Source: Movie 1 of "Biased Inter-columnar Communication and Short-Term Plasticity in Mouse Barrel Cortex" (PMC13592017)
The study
The authors cut 200 µm slices of mouse somatosensory cortex, stimulate one spot electrically and image voltage to study how barrels (whisker-related units of cortical layer 4, L4) communicate. The genetically targeted hybrid voltage sensor (hVOS) is in Scnn1a excitatory neurons, whose cell bodies lie in L4; signal in layer 2/3 (L2/3) is attributed to their processes.

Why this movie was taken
It is an example of L4 stimulation. Left: map of fluorescence change (ΔF/F), black/blue low to red high (0.06%), with a clock in ms; the resting fluorescence image appears at the end, with a star at the stimulation site. Right: ΔF/F traces from the outlined regions: blue, L4 of the stimulated (home) barrel; green, L2/3 home; orange, L4 of the neighbor barrel; red, L2/3 neighbor. Downward means depolarization. Dashed line: stimulus. Camera rate 2 kHz; scale bar 100 µm. Slice plane is not stated; the printed clock and trace axis may be offset.

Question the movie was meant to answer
After a stimulus in L4 of one barrel, where and when does the voltage signal change, and how do the four regions compare?

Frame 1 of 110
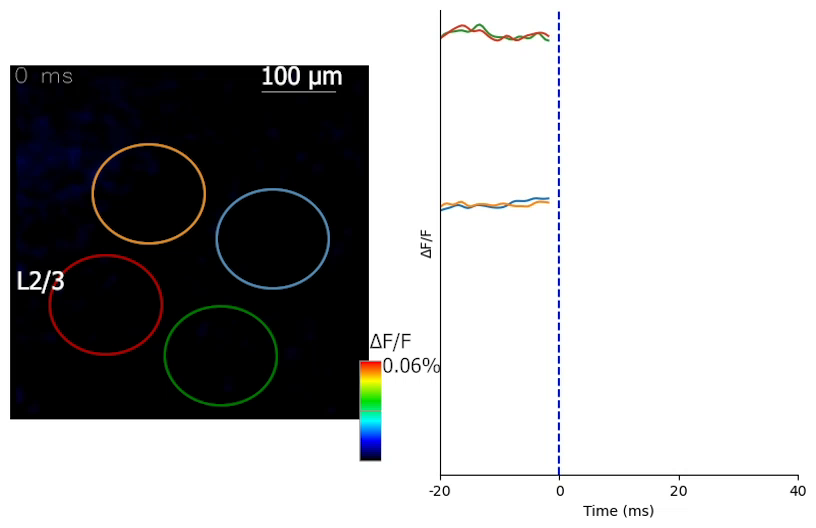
The slice is at rest just before the stimulus, and its labelled neurons show no coordinated depolarization. These are Scnn1a excitatory cells of L4, mainly spiny stellate and star pyramidal neurons in other work. Normally they receive thalamic input, excite one another strongly within their own barrel, and send axons up to L2/3 of the same column. Direct excitatory links between neighboring barrels are known to be sparser, and unlabelled inhibitory interneurons usually limit how far excitation travels.

hVOS reports membrane potential through a membrane-anchored fluorescent protein and a mobile charged quencher, dipicrylamine. Depolarization drives the quencher through the membrane toward the protein and dims it, which is why the traces will fall. Each region averages many cells and processes, so spikes and synaptic potentials are pooled.

The shock in home L4 will test whether excitation stays in that barrel, climbs to home L2/3, or crosses to the neighbor column, and with what delay and size.

For now all four traces only wander slightly around baseline up to about 2 ms before the stimulus line, although the map clock already reads 0. The faint map speckle, densest beyond neighbor L4, is probably noise. The vertical gap between the L4 and L2/3 traces is probably a display offset, not a voltage difference.

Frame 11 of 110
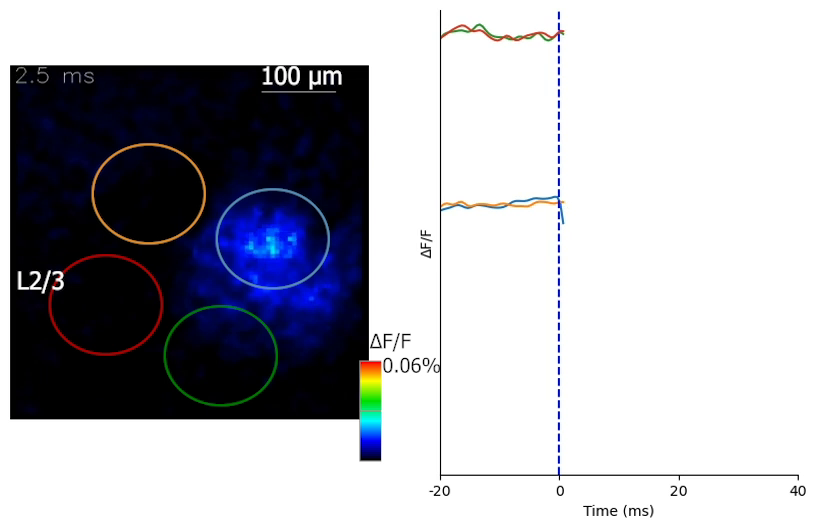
The labelled neurons of home L4 begin to depolarize almost as soon as the shock arrives. Their trace turns sharply down within about 1 ms of the stimulus line, while the map signal rises from barely detectable to a focus near the middle of the home barrel, at roughly a third of full scale. This is probably direct electrical excitation of cell bodies and axons near the electrode, since chemical synapses have had little time to contribute.

A weaker signal spreads out of home L4 about equally toward home L2/3 and along the layer on both sides, but hardly toward the deeper layers, and it just enters the near edge of home L2/3. Spikes in the labelled cells' ascending and horizontal axons could travel this far so quickly, though direct excitation of more distant processes is also possible. The home L2/3 average has not clearly moved, and both neighbor regions stay at baseline.

The map clock starts about 2 ms before the stimulus, and the faint signal right at the line may reflect temporal smoothing.

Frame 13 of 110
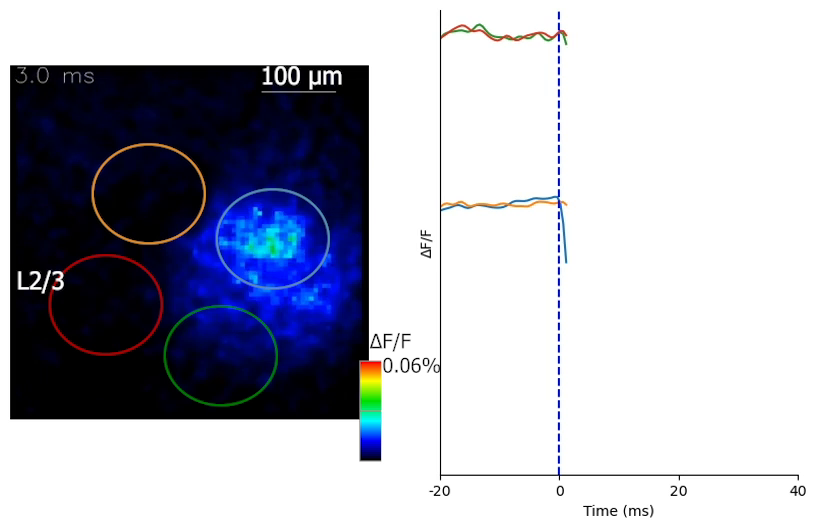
Home L4 neurons are depolarizing together at a steep rate, and the response is starting to reach home L2/3. In the 0.5 ms since the last note, the home L4 trace has fallen to roughly two and a half times its earlier depth. The map focus has climbed to about half of full scale and widened across much of the barrel. Directly evoked spikes probably still dominate, with the earliest synaptic potentials between L4 cells perhaps beginning to add.

The home L2/3 trace now turns down slightly, barely beyond its baseline wander, as weak signal extends further into that region. The lag of about 0.5 ms over roughly 170 µm would suit spikes in thin ascending axons. Because only Scnn1a cells carry the sensor, this need not mean that L2/3 neurons themselves are responding. A separate stronger patch lies just outside home L4, on the side away from the neighbor and tilted toward L2/3, possibly a cluster of labelled cells or processes, or the edge of another barrel.

Neighbor L4 stays at baseline, and the tiny dip in neighbor L2/3 is within noise.

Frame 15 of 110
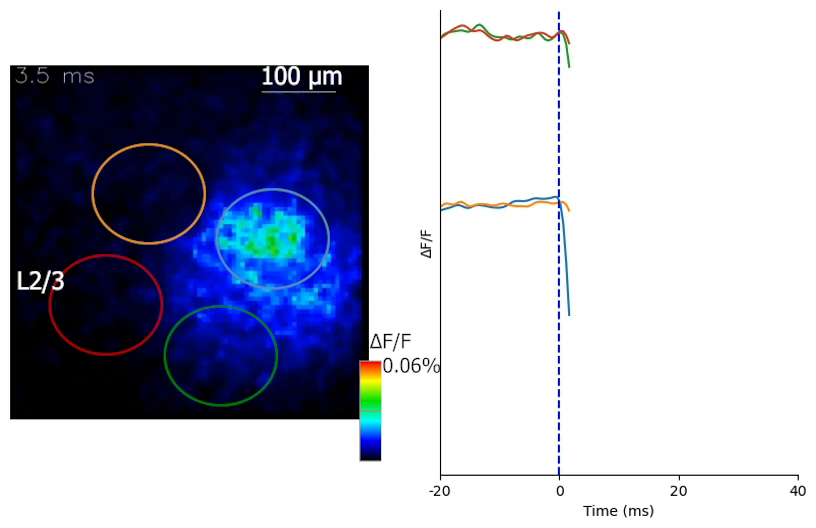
Home L4 is recruiting more of its labelled neurons, and home L2/3 now clearly responds. The home L4 trace has fallen to nearly twice its depth of 0.5 ms ago and is not yet slowing. On the map, the hottest spots rise only a little above half of full scale while strong signal fills in toward the barrel edge facing the neighbor column, so much of the gain comes from wider involvement. At about 1.5 ms after the shock, the first synaptic potentials between L4 cells are probably adding to directly evoked spikes.

Home L2/3 has roughly tripled its deflection, well beyond baseline wander. On the map, which shows all regions on one scale, it reaches only about a sixth of the home L4 signal; its trace looks deeper, so the L2/3 traces are probably drawn enlarged. The signal remains stronger on the side nearer L4. This supports the ascending-axon reading, though dendrites could also contribute.

Weak signal spills past home L4 toward the neighbor column. Both neighbor traces tip slightly downward, at or just beyond their noise, so they may be starting to respond, but this is not yet secure.

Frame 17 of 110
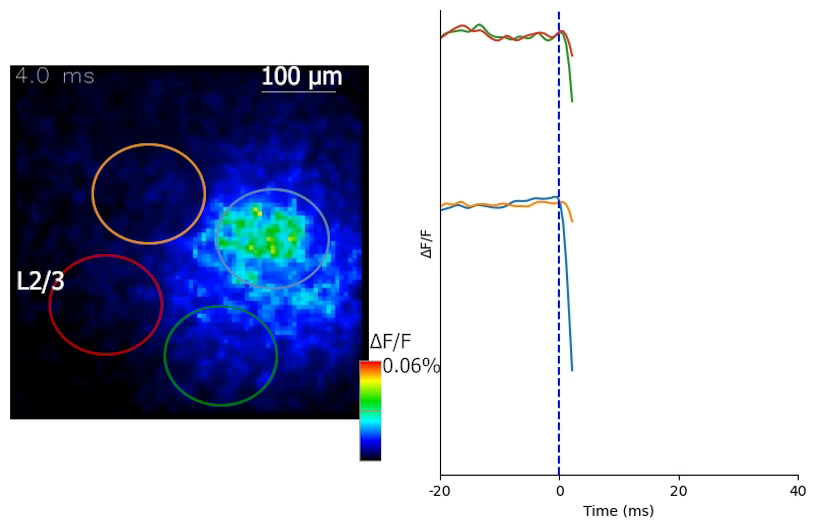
Excitation now reaches the neighbor column, while the home column still responds far more strongly. Neighbor L4 and neighbor L2/3 roughly double their small deflections and clear their baseline wander at about 2 ms, confirming the response suspected earlier. Neighbor L4 is only about a tenth as deep as home L4, and neighbor L2/3 about a third as deep as home L2/3. The two fall almost together, so neighbor L2/3 is probably not waiting for relay through neighbor L4. Labelled axons or dendrites crossing the border could carry both signals, with early synaptic input possible; in other work a small fraction of L4 spiny axons branches profusely in the neighboring barrel (PMC3394394). Scattered light from home L4 could add some, though their later onset argues against it as the sole source.

Home L4 deepens by nearly half at an undiminished rate, with its hottest spots near two thirds of full scale. Home L2/3 doubles, to a little over a fifth of home L4 on the map's common scale, and its weak signal now spreads deeper into the region, as expected if more ascending processes are joining.

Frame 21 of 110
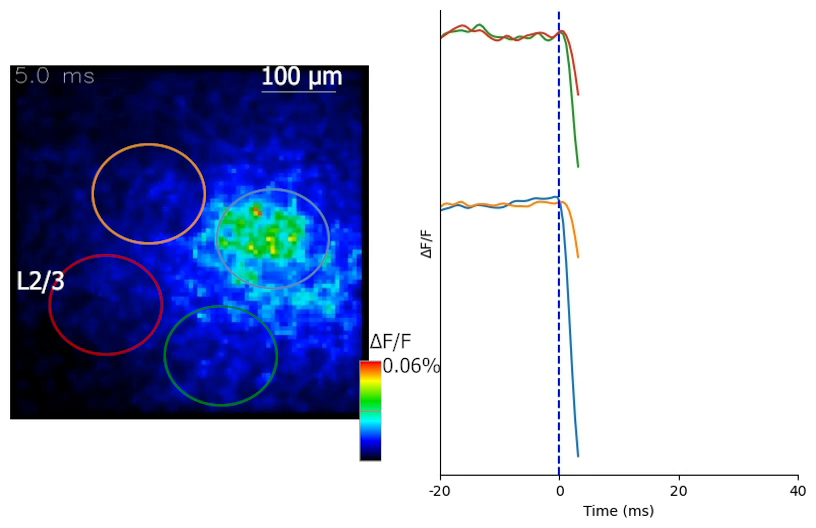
Excitation is now growing fastest, in proportion, outside the stimulated barrel. Over the last millisecond, to about 3 ms after the shock, home L4 deepens by half but its fall begins to slow, as expected if directly evoked spikes are running out and synaptic potentials carry more of the response. Its active area hardly widens; instead, already active patches strengthen, one approaching full scale.

Home L2/3 nearly doubles on its trace, with signal now throughout the region at about a quarter of the home L4 level on the map. Its ascending processes probably keep depolarizing as more L4 cells fire.

Neighbor L4 nearly triples, to about a fifth of home L4, and neighbor L2/3 reaches nearly half of home L2/3. Both neighbor traces still steepen while home L4 slows, which further weakens scattered light as the sole source and suits added synaptic input. Neighbor L4's faint signal is strongest in its half facing the home barrel, suggesting lateral entry through L4. Its near-parallel rise with neighbor L2/3 still gives no sign of a relay between them.

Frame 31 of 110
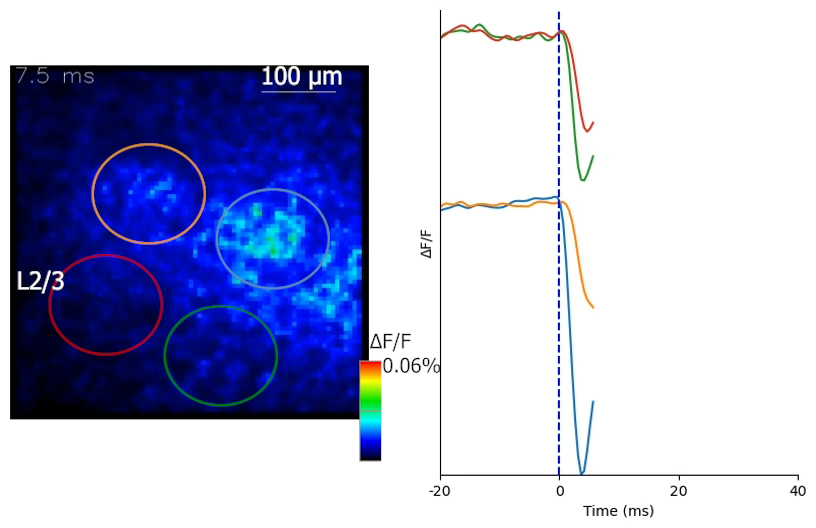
Home L4 has passed its peak and is repolarizing, while tissue on both sides of it is still depolarizing or holding, so excitation now outlasts its source. Home L4 peaks near 4 ms and loses about a quarter of its depth by about 5.6 ms, its strongest patches dimming across the barrel. Spike repolarization and fading synaptic currents probably drive this, perhaps helped by inhibition from unlabelled interneurons.

Home L2/3 turns at nearly the same time, as expected if its labelled processes follow home L4 firing. Neighbor L2/3 peaks later, near 4.7 ms, whereas neighbor L4 doubles its depth and only slows, with active patches now spread through more of the barrel. This opposite course excludes scattered light as its main source and suits synaptic recruitment. Neighbor L2/3 peaking first argues against simple relay through neighbor L4.

The patch beyond home L4, on the side away from the neighbor, rose early with home L4 but does not fade with it; it holds and even strengthens slightly. Its cells are therefore probably being driven by their own synaptic input as well, so excitation may be spreading along the layer in both directions.

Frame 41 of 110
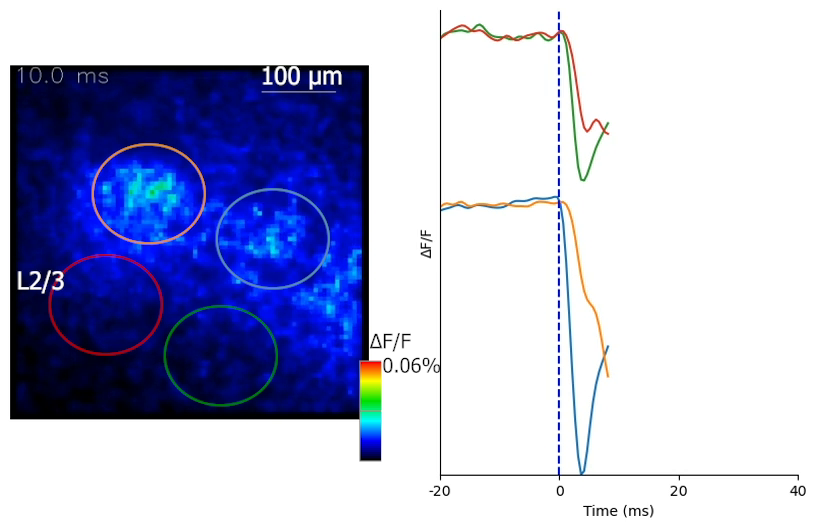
Neighbor L4 enters a second, faster phase of depolarization and overtakes home L4, so the adjacent barrel is now generating its own response. Its trace slows to a shoulder near 5 to 6 ms, then steepens and crosses the home trace near 7.5 ms. By 8 ms it is about 65% deeper than at the last note, while home L4 has fallen to just over half its peak. Active patches fill the barrel's interior, with the strongest near its center, which suits recurrent excitation among neighbor L4 cells, probably with some spiking, after weaker lateral input. In other work L4 spiny neurons are unusually densely interconnected within a barrel (PMC3394394).

Neighbor L2/3 recovers slightly, then turns down again near 6 ms, about when neighbor L4 steepens, so what I called its peak was only a first component. The first component still argues against relay, but the second could be spikes ascending from neighbor L4.

The tissue beyond home L4 on its other side also makes a small second rise, peaks before neighbor L4 does and is already fading, so late excitation appears on both flanks of the shocked barrel. Both home traces keep recovering, more slowly in L4, where residual synaptic depolarization probably remains.

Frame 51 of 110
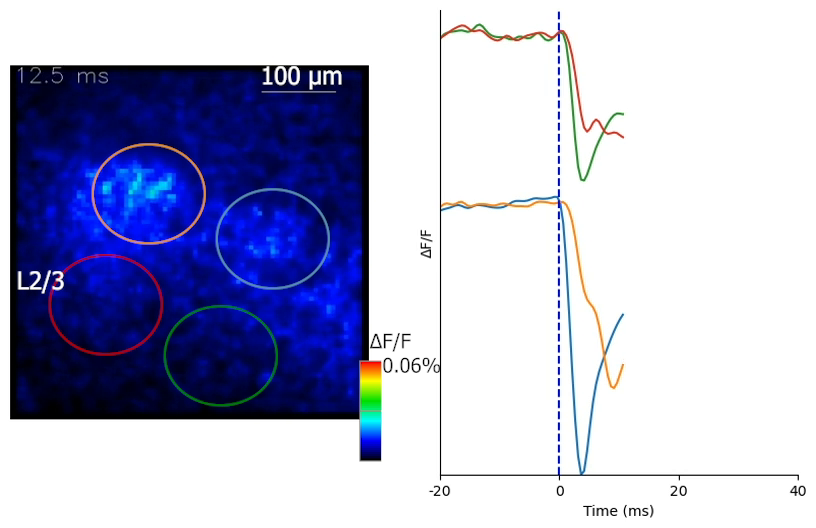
Neighbor L4's own response reaches its maximum and begins to repolarize, while the excitation moves on through the barrel to its far side. The trace peaks near 9 ms, about 5 ms after home L4 and at roughly two thirds of home L4's peak depth. It then loses about a tenth of its depth by 10.7 ms, much less than home L4 lost in a similar time after its own peak. On the map the half facing home and the center dim first, the far half peaks up to 1 ms later, and tissue just past the far border keeps rising for about 2 ms after the center has turned. That is roughly 100 µm in 1 to 2 ms, several times slower than the early spread into home L2/3, so cells probably recruit one another by synapses here; this staggering would also help give the average its rounded, slow decline. Depressing recurrent synapses and unlabelled interneurons probably end the growth.

Home L4 keeps recovering, to about 40% of its peak. Home L2/3 stops recovering near 10 ms at just over half its peak, perhaps because slow synaptic potentials remain.

Neighbor L2/3 stays depolarized, drifting slightly deeper even as neighbor L4 turns. Spikes ascending from the later-firing far part of the barrel could contribute, as could prolonged synaptic or dendritic depolarization.

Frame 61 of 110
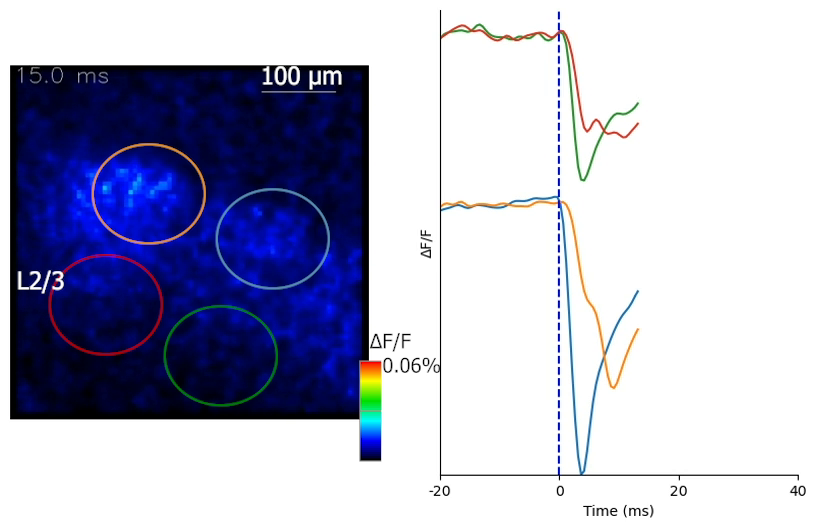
All four regions are now repolarizing, but neighbor L4 does so from its home-facing side outward, so its excitation ends in the order in which it spread. Its trace falls to about two thirds of its peak by 13 ms. Over the last 2.5 ms the half facing home loses about a third of its map signal and the far half about a fifth, while tissue just past the far border loses less than a tenth. No further area joins, which suits firing that is winding down as synaptic potentials decay. Neighbor L4 remains about a third deeper than home L4, which creeps back to roughly a third of its own peak, but the gap is narrowing.

Neighbor L2/3 turns near 11 ms, about 2 ms after neighbor L4, and recovers slightly. Delayed ascending activity from neighbor L4 is a plausible cause of the lag, though slow dendritic or synaptic potentials could also explain it.

Home L2/3 resumes recovering around the same time, so its halt near 10 ms was only a pause, perhaps from brief late excitation re-entering the home column, though that is a guess.

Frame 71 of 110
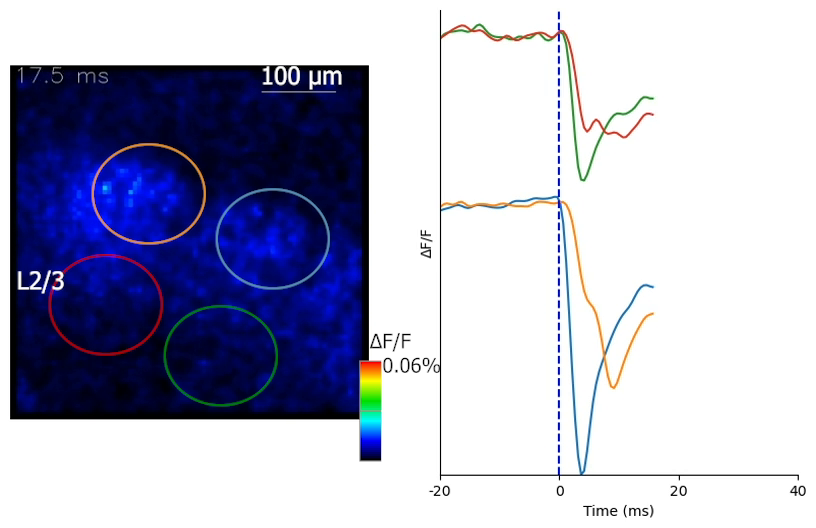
Repolarization slows almost together in all four regions, so the slice's return to rest pauses on a residual depolarization. Home L4 and home L2/3 stop recovering near 14.5 ms, at about 30% and 45% of their peak depths. Shortly afterward neighbor L2/3 flattens at nearly 80% of its deepest point, and neighbor L4 slows to a creep at about 60% of its peak. Slow synaptic current probably holds the cells up; L4 spiny stellate cells in other work have a relatively large NMDA receptor component in their synaptic currents even near rest (PMC5210381). Low-level asynchronous firing could add to it. Because the stall is brief and shared, slow baseline drift or common noise is also possible.

Neighbor L4 remains deeper than home L4, though their gap has narrowed. Its activity wanes first in the half facing home, while a few patches persist centrally and toward the far side. Maintenance by cells within the neighbor barrel fits this better than continued input from home.

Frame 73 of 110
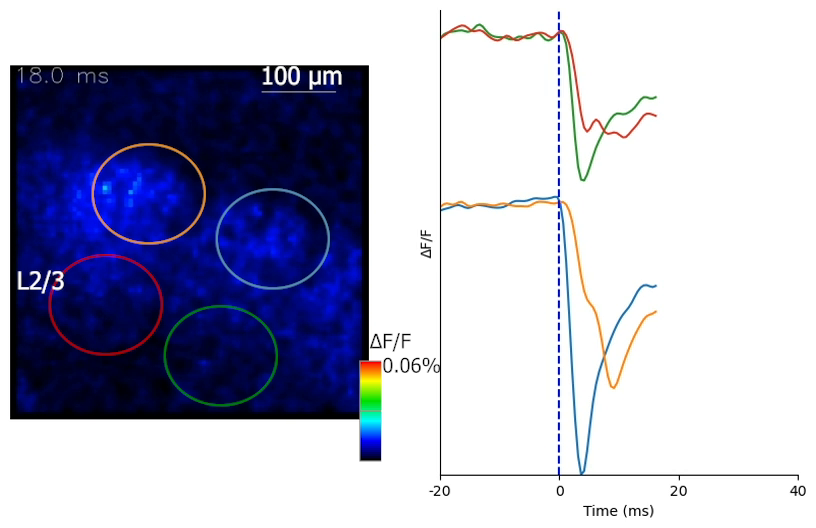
The slice barely changes over this 0.5 ms, so its labelled neurons hold the residual depolarization instead of completing their return to rest. Home L4 stays near 30% of its peak depth, and home L2/3 is equally flat. Neighbor L4 still creeps toward baseline, to just under 60% of its peak. Neighbor L2/3 tips slightly deeper, but by no more than its baseline wander, so this is not evidence of new excitation.

The same few patches persist in the center and far side of neighbor L4, and weak signal remains across home L4, with no new area joining. Stable patches suit slow synaptic current in cells that were already active better than a fresh wave of firing. Half a millisecond is too short to separate that from baseline drift.

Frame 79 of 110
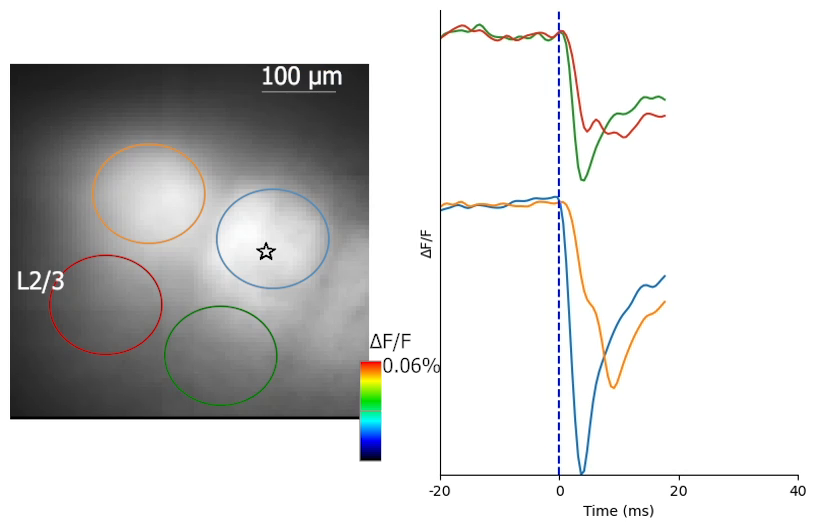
Both L4 barrels resume repolarizing while L2/3 lags, so the residual depolarization in L4 is slowly decaying rather than being held. By about 17.6 ms, home L4 has fallen to just under 30% of its peak depth and neighbor L4 to just over 50%. Decaying slow synaptic current would fit, though drift remains possible. Neighbor L2/3 stays flat near 80%, and the slight dip in home L2/3 is within noise.

The resting image shows hVOS concentrated in two barrels with a dimmer, septum-like gap between them, and much weaker in L2/3, as expected if only processes of L4 cells carry it there. The stimulation site lies inside home L4, so neighbor L4 responded from outside the shocked barrel. On the other side of home L4 the label dips and then brightens again in line with the two barrels, toward the edge of the field. The patch that was active there from early on may therefore belong to a third barrel, partly cut off, rather than to stray cells or processes. Activity can no longer be mapped, since this image replaces the ΔF/F map, which ended at 18.0 ms on its clock.

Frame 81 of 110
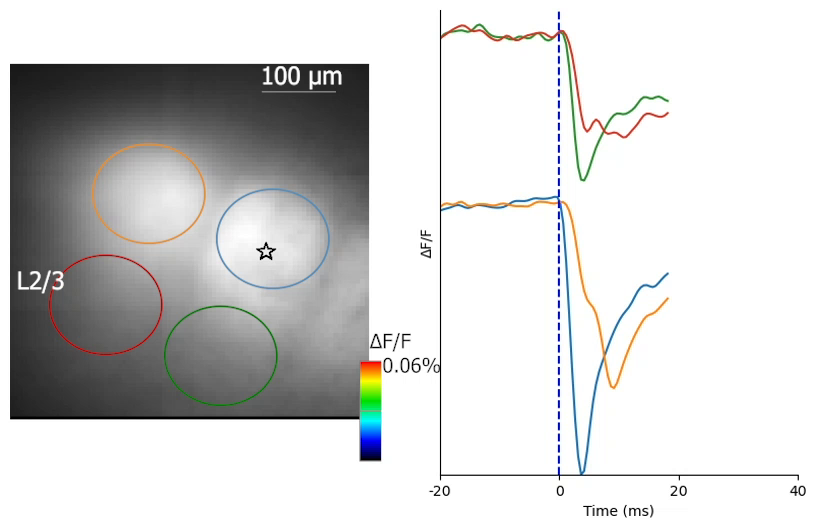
Both L4 barrels keep repolarizing slowly, continuing the course in the last note with no sign of new excitation. Over about 0.5 ms, to roughly 18 ms after the shock, home L4 recovers to just over a quarter of its peak depth and neighbor L4 to about half. Their traces rise nearly in parallel, although neighbor L4 peaked about 5 ms later. Similar slow synaptic currents decaying in both barrels would fit, but so would baseline drift shared by L4.

L2/3 shows no consistent change: the home region dips slightly while the neighbor region recovers slightly, each by no more than its baseline wander. These opposite movements give no evidence for drift uniform across the slice, but are too small to show that the processes in L2/3 are taking separate courses. All four regions remain depolarized relative to their pre-stimulus baselines. With only the resting image displayed, the traces cannot show which cells within each barrel hold this residual signal.

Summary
L4 excitatory neurons excite one another within a barrel and send axons to L2/3; the sparser links between barrels can carry excitation sideways. Here the shock depolarized home L4 within about 1 ms, probably by exciting cells and axons directly. Home L2/3 followed 0.4 to 0.8 ms later, consistent with spikes in ascending axons of labelled cells. Both home regions peaked near 4 ms. The neighbor regions responded clearly by 2 ms. Neighbor L4 slowed at 5 to 6 ms, then depolarized faster, overtook home L4 near 7.5 ms and peaked near 9 ms, while home L4 was repolarizing. Recurrent excitation within that barrel, triggered by lateral input, probably generated this second phase, which then moved to the barrel's far side and past its border over about 2 ms. Neighbor L2/3 had an early component near 4.7 ms and a slightly deeper one near 11 ms. By 18 ms home L4 was at just over a quarter of its peak and neighbor L4 at half; by 25 ms they were at about a fifth and two fifths, still recovering overall. Slow synaptic current probably held them, though drift is possible.

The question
The movie answers where and when clearly, but explains the mechanism only partly. Depolarization begins in home L4, reaches home L2/3, then appears almost together in neighbor L4 and L2/3 (frames 11 to 17). Home L4 peaks earliest and deepest, with home L2/3 alongside it. Neighbor L4 reaches about two thirds of home L4's peak roughly 5 ms later (frames 31 to 51). Neighbor L2/3 reaches about 70% of home L2/3's peak and recovers least (frames 61 to 81). Between layers the traces mislead: they draw the L2/3 pair about twice as large as the map does. On the map, home L2/3 peaks at about a quarter of home L4. This is one example without pharmacology, so routes and synapses remain inferred.

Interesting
1. Neighbor L4 depolarizes in two phases, and the second travels away from home at about 50 to 90 µm per ms (frames 31 to 51), much slower than the early spread into home L2/3. Weak lateral input may bring the barrel to a threshold for recurrent firing, which then passes from cell to cell. In the paper's movie of L2/3 stimulation, from another slice, both L4 barrels peak within about 0.5 ms of each other and neighbor L4 lacks the late, larger phase, so the delay is not a fixed property of a neighbor barrel. I am confident in the phases, moderately in the cause. Graded stimulus strength should reveal a threshold; glutamate receptor blockers should remove the second phase, and whole-cell recordings would show spiking.

2. Neighbor L2/3 starts with neighbor L4, shows an earlier first component and stays depolarized longer. It may receive input directly from the home column, with spikes from neighbor L4 or slower synaptic or dendritic potentials added later. Confidence is moderate to low. Cuts restricted to L4 or L2/3 between the columns would separate the routes.

3. Tissue beyond home L4, away from the neighbor, rises with home L4, holds while home L4 falls, makes a small second rise near 7 ms and then fades (frames 15 to 51). Resting label dips past home L4 and brightens again there in line with the two barrels, so it may be a third barrel cut off by the field edge, implying spread in both directions. Confidence is low to moderate, because the second rise is small and no trace was drawn there. Shifting the field, extracting its trace and staining barrel borders would test this.

